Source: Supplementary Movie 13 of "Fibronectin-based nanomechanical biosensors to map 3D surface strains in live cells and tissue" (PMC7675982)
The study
The authors make an ultra-thin, fluorescently labelled fibronectin mesh (the NMBS), lay it on the surface of cells or tissues, and follow its nodes over time to measure surface strain.

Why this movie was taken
It is a second example of a live, dissected adult Drosophila ovariole undergoing muscle sheath contractions, filmed by high-speed spinning-disk confocal microscopy at 25 °C, with a 3D stack about every 1 s (0.2 µm z-steps). The ovarioles in these experiments carry Moesin-GFP (actin) with or without a histone-RFP nuclear marker; neither is identified in the frames seen. The first frame shows the mesh in greyscale (designed as 2 µm lines, 2 µm apart; scale bar 7 µm). The last frame shows the computed mesh, one line per node-to-node segment, coloured by strain relative to a reference state: red is lengthened (to +0.50), blue is shortened (to -0.50), pale is near zero (scale bar 5 µm). The printed clock reads 0.0 s in the first frame and 19.0 s in the last; it may restart between sections.

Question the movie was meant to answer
How does the mesh on the ovariole surface deform over time, where, by how much, and with what timing?

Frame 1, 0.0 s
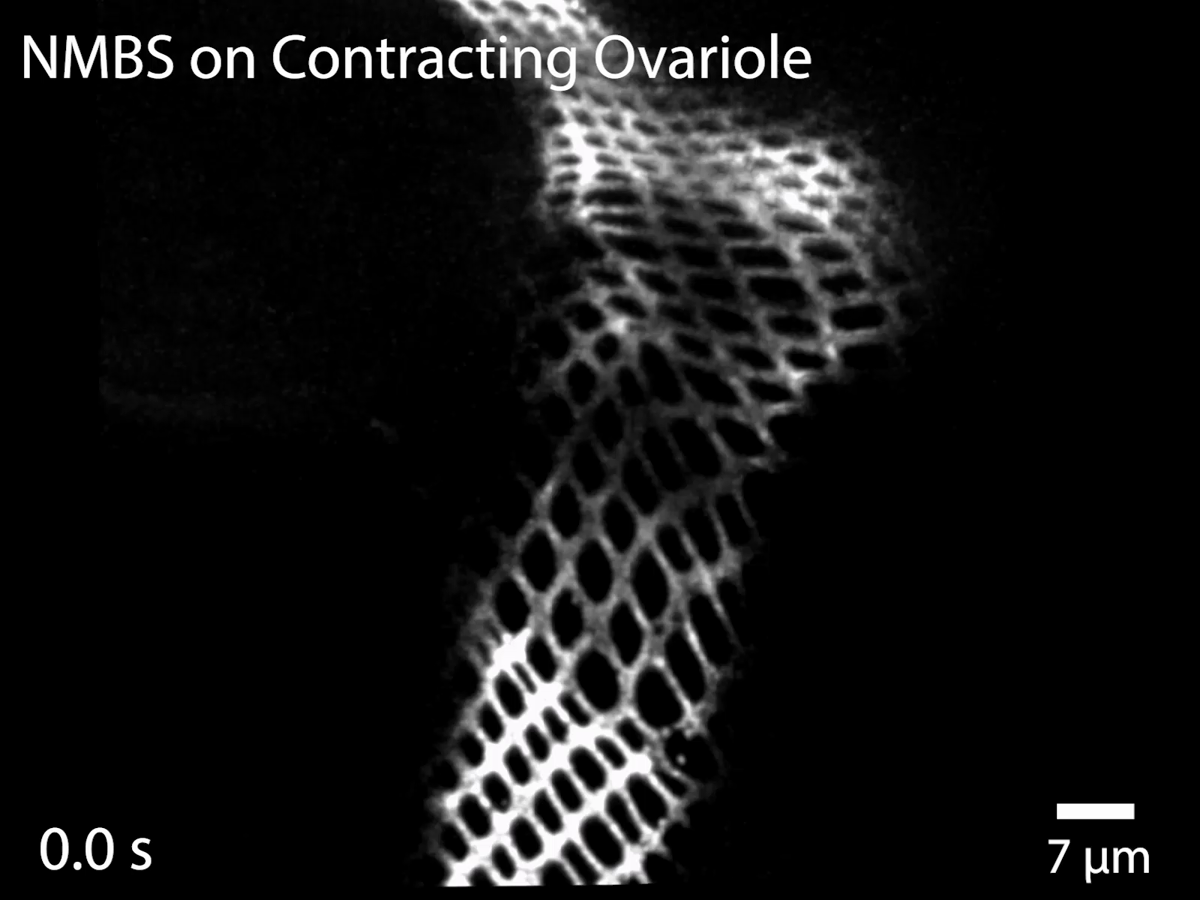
The ovariole is a tube of egg chambers in which germline cells are wrapped by follicle epithelium and basement membrane, with a thin sheath of striated muscle outside. In other work its fibres all circle the tube and contract rhythmically even when the ovariole is isolated (PMC1526757), squeezing and shifting the chambers, which probably helps move eggs along. Actomyosin shortening in the sheath should compress the surface along its fibres, while the nearly incompressible contents push it outward elsewhere. Where the fluorescent fibronectin mesh rides on that surface, the distance between its nodes will report local stretch and shortening.

Only the mesh is visible here; muscle fibres and cells are not. It forms a narrow stretch and covers a broader bulge, possibly an egg chamber or a fold in the sheath. In a companion recording of another ovariole, part of a similar mesh extends past the labelled nuclei, so the narrow stretch here may also span beyond the tissue, and the tube's axis cannot be read from the mesh. Designed as 2 µm squares, its openings are now skewed ovals and parallelograms, many roughly 4 to 7 µm long and 2 to 3.5 µm wide. They lie crosswise over the bulge but run more lengthwise along the narrow part. The mesh is therefore already unevenly deformed, though draping and tilted viewing could cause much of this. One frame cannot show whether the muscle is relaxed or contracting; that needs node movement over time.

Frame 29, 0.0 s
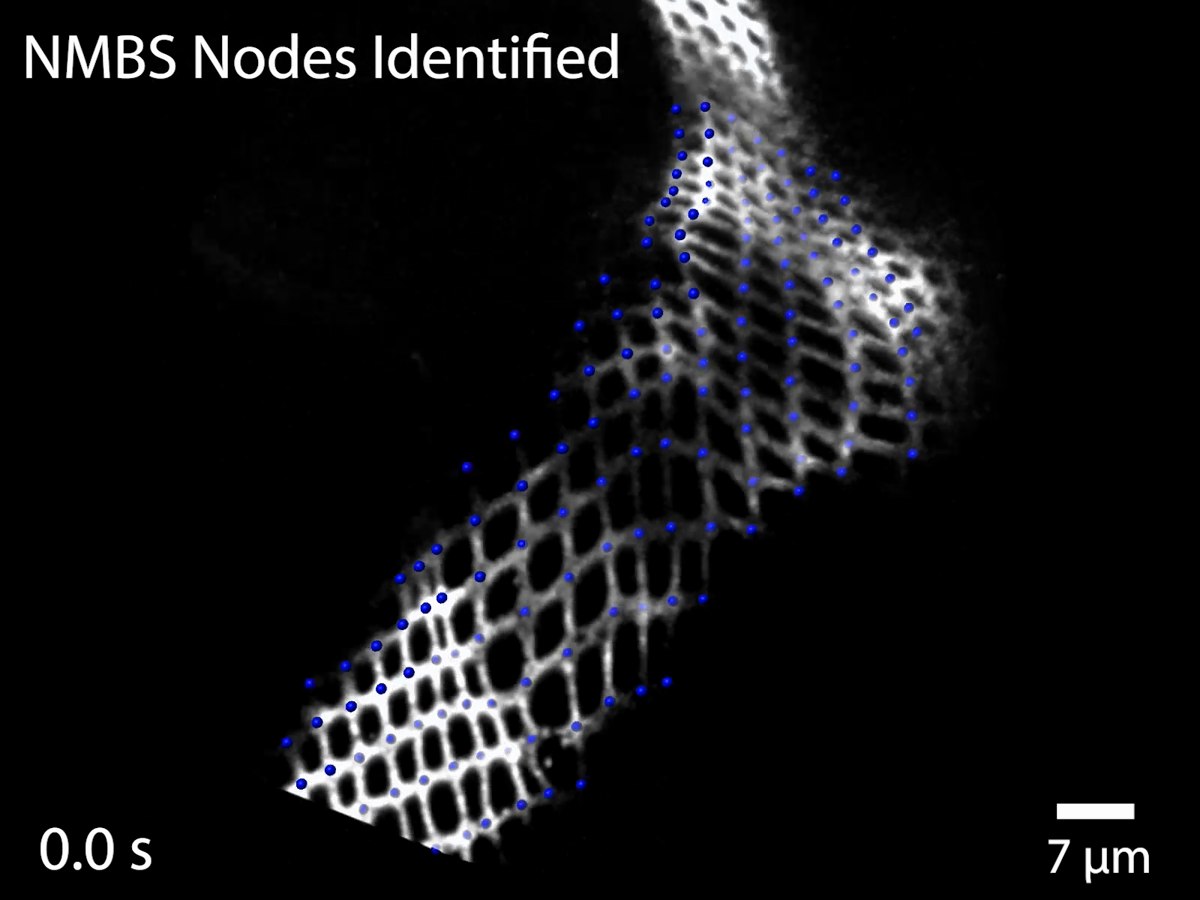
The muscle sheath has not moved: the clock still reads 0.0 s, and the tissue swings round only because the same 3D stack is being turned. Nothing here can be read as contraction. The turn does reveal the ovariole's relief, with the bulge still standing out from the narrow stretch, so the mesh follows a truly curved surface.

It also refines the earlier caution about tilt. Many openings change outline with the viewing angle, but the patch of small, tightly spaced openings at the far end of the narrow stretch still sits against much larger ones. Some of the unevenness is therefore real, probably from how the mesh settled, or from tension already in the tissue.

The mesh crossings are now marked as nodes in 3D. If the mesh adheres well, each node moves with the tissue beneath it, so later changes in spacing can separate local shortening or stretch of the surface from whole-ovariole bending or displacement.

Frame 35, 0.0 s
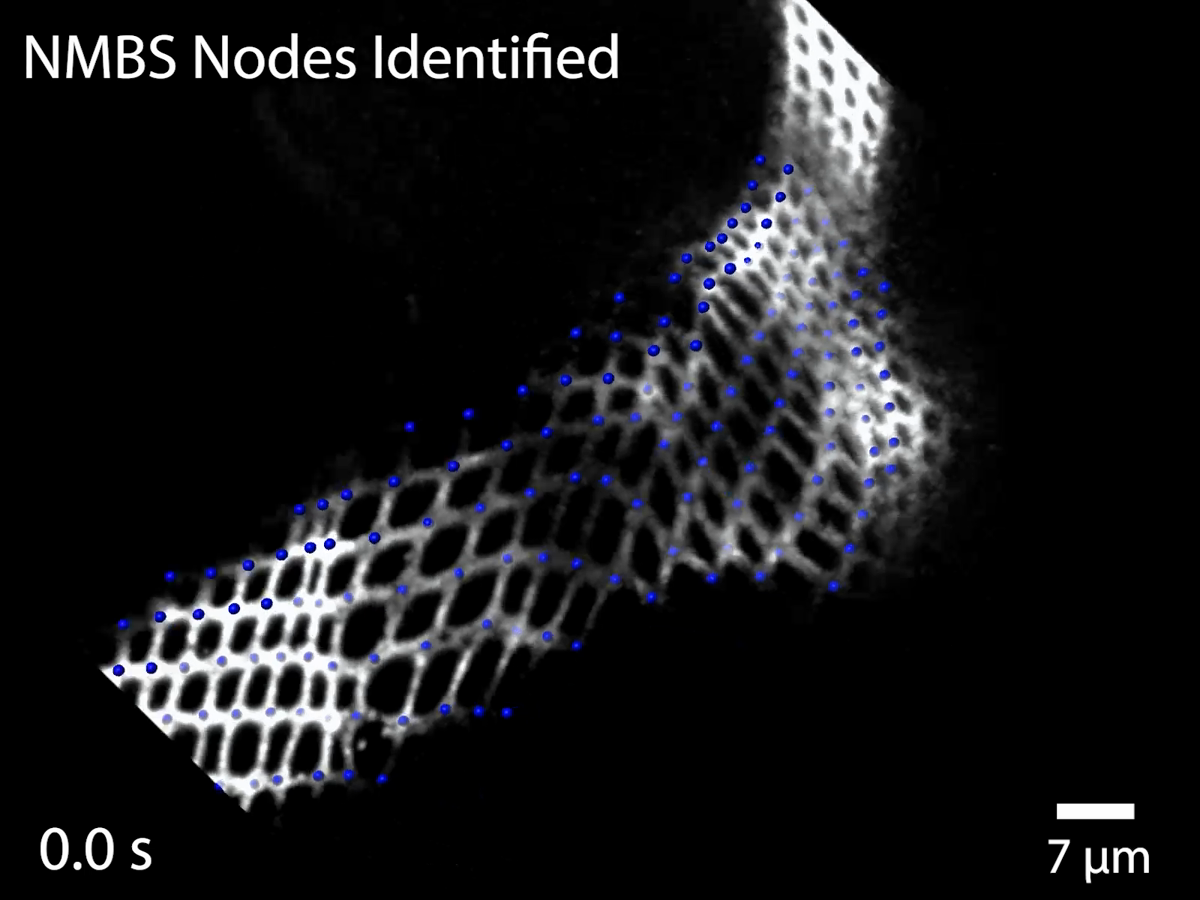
The muscle sheath is still at the same instant: the clock stays at 0.0 s, and the tissue and its nodes swing round together because the view is being turned. No contraction or relaxation can be inferred.

The new angle does show how the starting state will limit the reading. In the narrow stretch, closely packed openings still give way abruptly to much larger ones, so neighbouring patches of surface enter the recording with unequal node spacing. This spacing may come from how the mesh was laid down rather than from muscle tension, so only its change from a reference state can report tissue strain.

The mesh also continues past the bulge as a strip without marked nodes. Any sheath activity there will go unmeasured, although it could still pull on the tracked surface.

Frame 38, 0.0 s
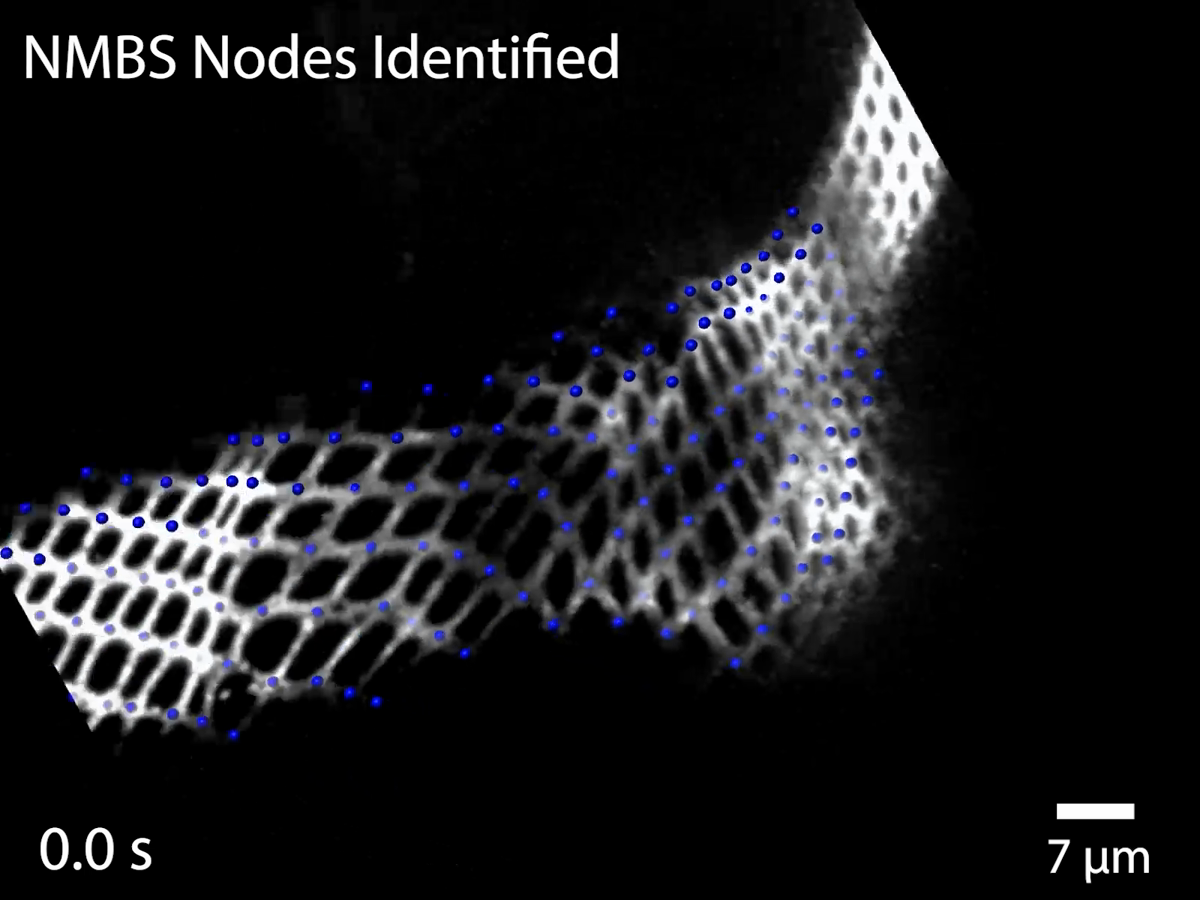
The muscle sheath still shows no activity: the clock remains at 0.0 s, and mesh and nodes swing together as the same stack is turned, so this remains the starting state against which movement can be compared.

This view sharpens one feature of that state. In the narrow stretch, the change from closely packed to large openings falls along a line crossing several mesh rows, with especially slim openings just on its packed side. The pattern persists as the angle changes, so tilt alone is unlikely to explain it. Away from those slim ones, packed openings measure roughly 4 by 2 µm, no smaller than the designed 2 µm gap, while the large ones reach about 6.5 by 3.5 µm. The large side is therefore probably the more stretched, rather than the whole packed side being bunched. The mesh may have been pulled unevenly during transfer, or may change its support at that line, from tissue to another surface or free span. In Drosophila ovarioles sheath muscle fibres run around the tube (PMC1526757), so a fibre edge or contracted band is possible, but neither muscle nor tissue is visible here. If active muscle lies beneath, spacing there should change over time; a transfer defect alone would not produce such cycles.

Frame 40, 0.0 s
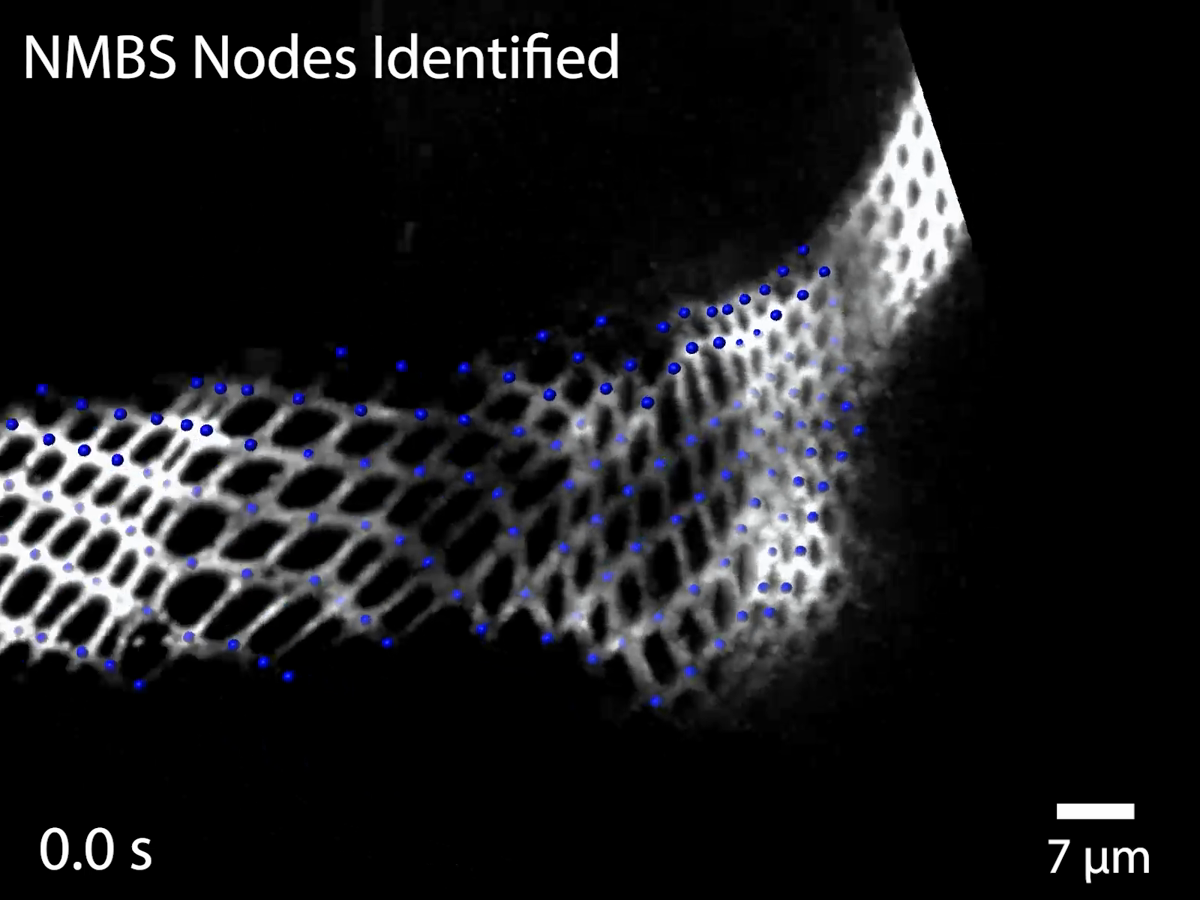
The muscle sheath is still held at one instant. The clock stays at 0.0 s, and the nodes keep their places on the mesh as the whole view swings round, so there is no contraction to read.

The line between packed and large openings in the narrow stretch persists through this turn as well. At one end of it, by the mesh margin, sits a ragged, misshapen opening with small bright specks. This looks like locally torn or snagged fibronectin, which tilts me slightly toward uneven pulling during transfer, although strong local tissue movement after attachment could also damage the mesh.

My earlier test for muscle at this line needs tightening: cyclic spacing there would show that the mesh deforms with its support, but not that muscle directly beneath is active, because a passive patch can be stretched by contracting neighbours. Timing would help separate the two, since a patch that shortens first is a better candidate for active contraction.

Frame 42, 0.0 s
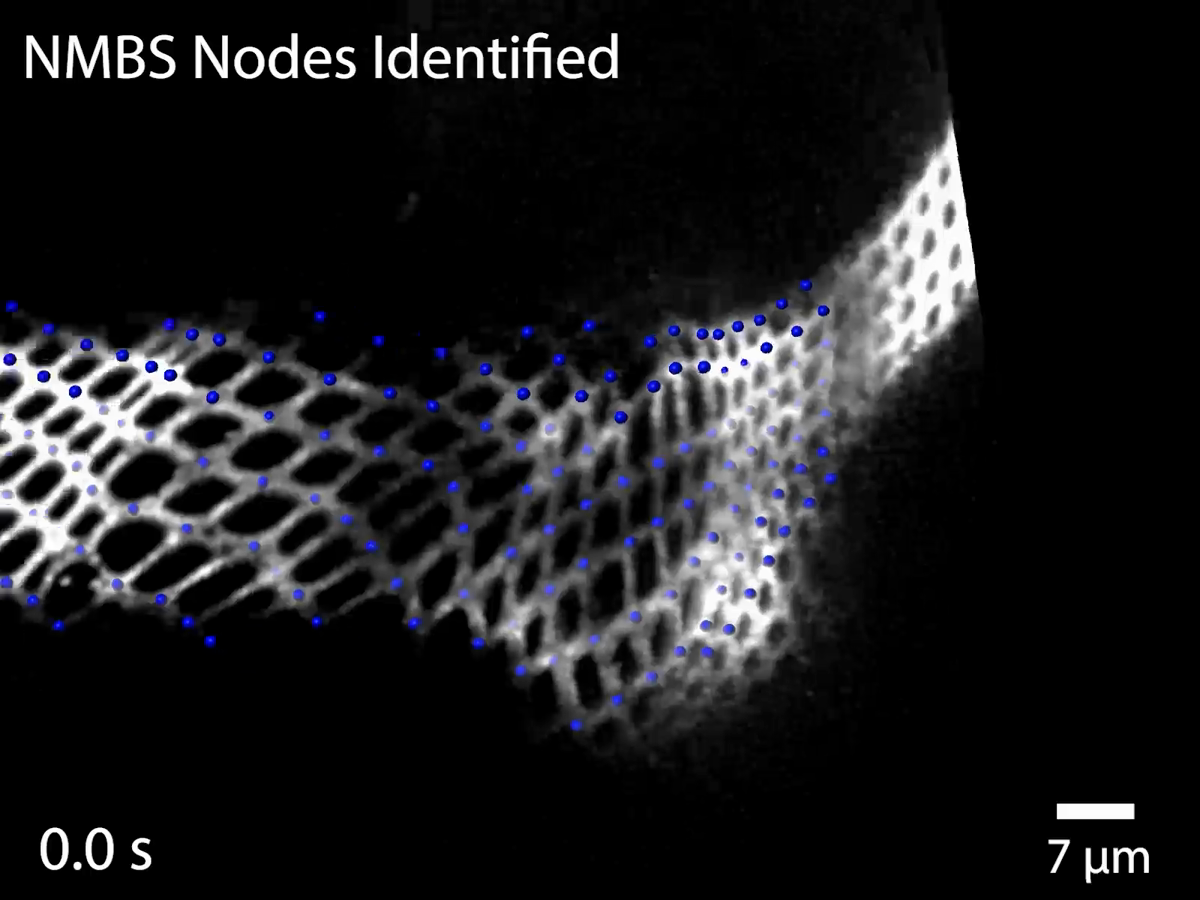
The muscle sheath is still caught at a single instant. The clock stays at 0.0 s, and the bulge, the narrow stretch and their nodes swing round together, so no contraction or relaxation has occurred in this interval.

The turn does add a caution about where strain can be trusted. Nodes crowd together on the steep far flank of the bulge, where the openings are small and blurred. Some of that crowding is probably slope seen obliquely rather than shortened tissue, so only distances measured in 3D can separate the two. Along one margin of the ovariole's tracked surface, several nodes sit where the fibronectin signal is very faint. Apparent stretch confined to those edge nodes would be weaker evidence of muscle action than a change shared by neighbouring, well-marked nodes, because sheath contraction should deform connected tissue coherently.

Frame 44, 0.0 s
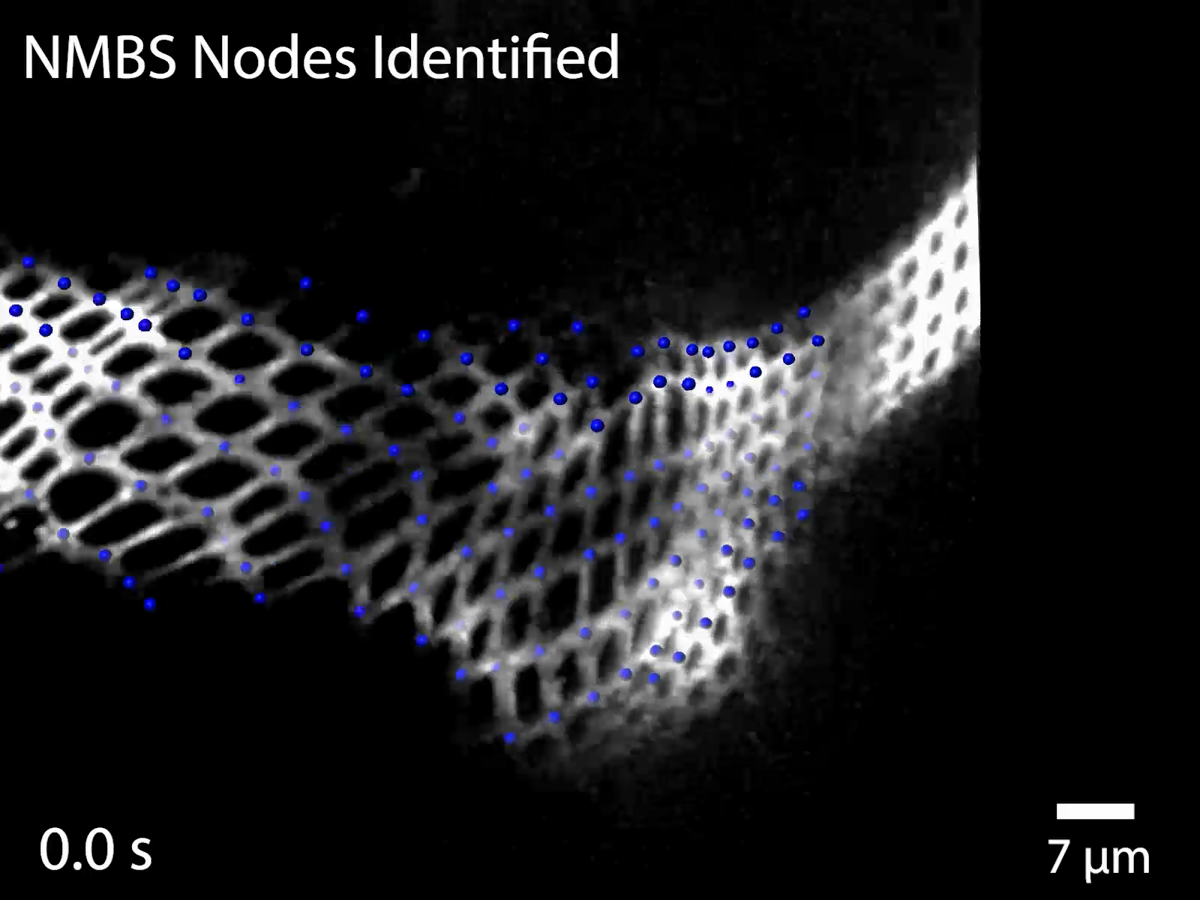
The muscle sheath is still at its starting instant: the clock stays at 0.0 s, and mesh and nodes turn together as one rigid view, so the ovariole has neither contracted nor relaxed.

What this angle adds concerns the junction between the narrow stretch and the bulge. The fibronectin is dimmer there and its openings swing from lengthwise to crosswise, yet mesh strands and nodes continue across without an obvious tear. If the mesh is well attached, shortening on one side could therefore be followed through the junction to the other. The junction may be a fold or a constriction between egg chambers, but with no cells visible that is a guess. A fold there could also act as a hinge when the sheath contracts, bringing the two regions closer while the surface itself barely strains. Segment lengths along the surface, rather than the distance between the regions, would tell those apart.

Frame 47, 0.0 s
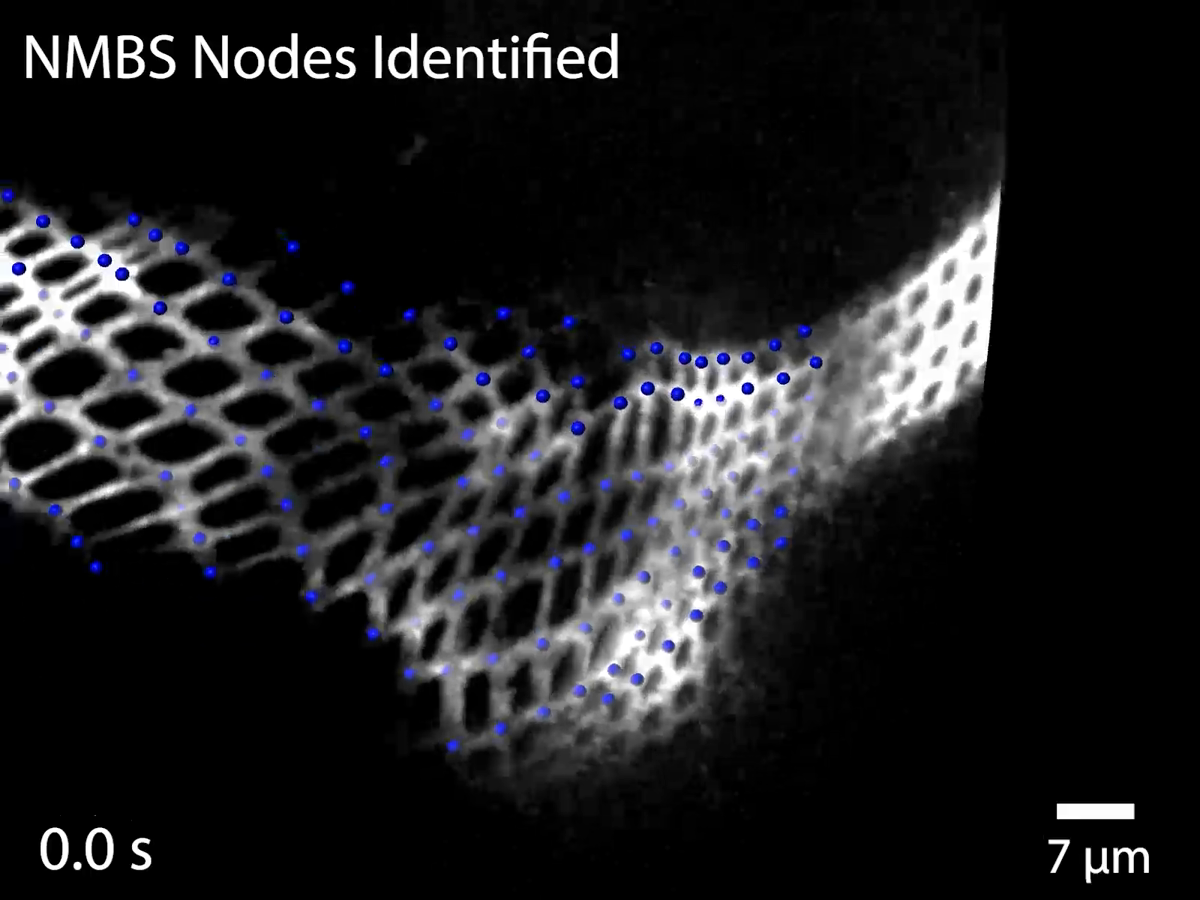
The muscle sheath is still at its starting instant: the clock stays at 0.0 s and the nodes stay on the same mesh crossings while the whole view turns. The ovariole has neither contracted nor relaxed.

The steady arrangement does show something about how contraction would register. In the narrow stretch, the large openings are lengthwise ovals and parallelograms, so many strands run obliquely to the tube rather than straight along or around it. If sheath fibres there run around the tube, as many do in Drosophila ovarioles, their shortening would fall between strand directions. The tissue could then partly close the openings like a trellis, changing the angles between strands while each segment shortens only modestly. A weak length change in one segment would therefore not rule out muscle action; segments in several directions around the same node would need to be read together.

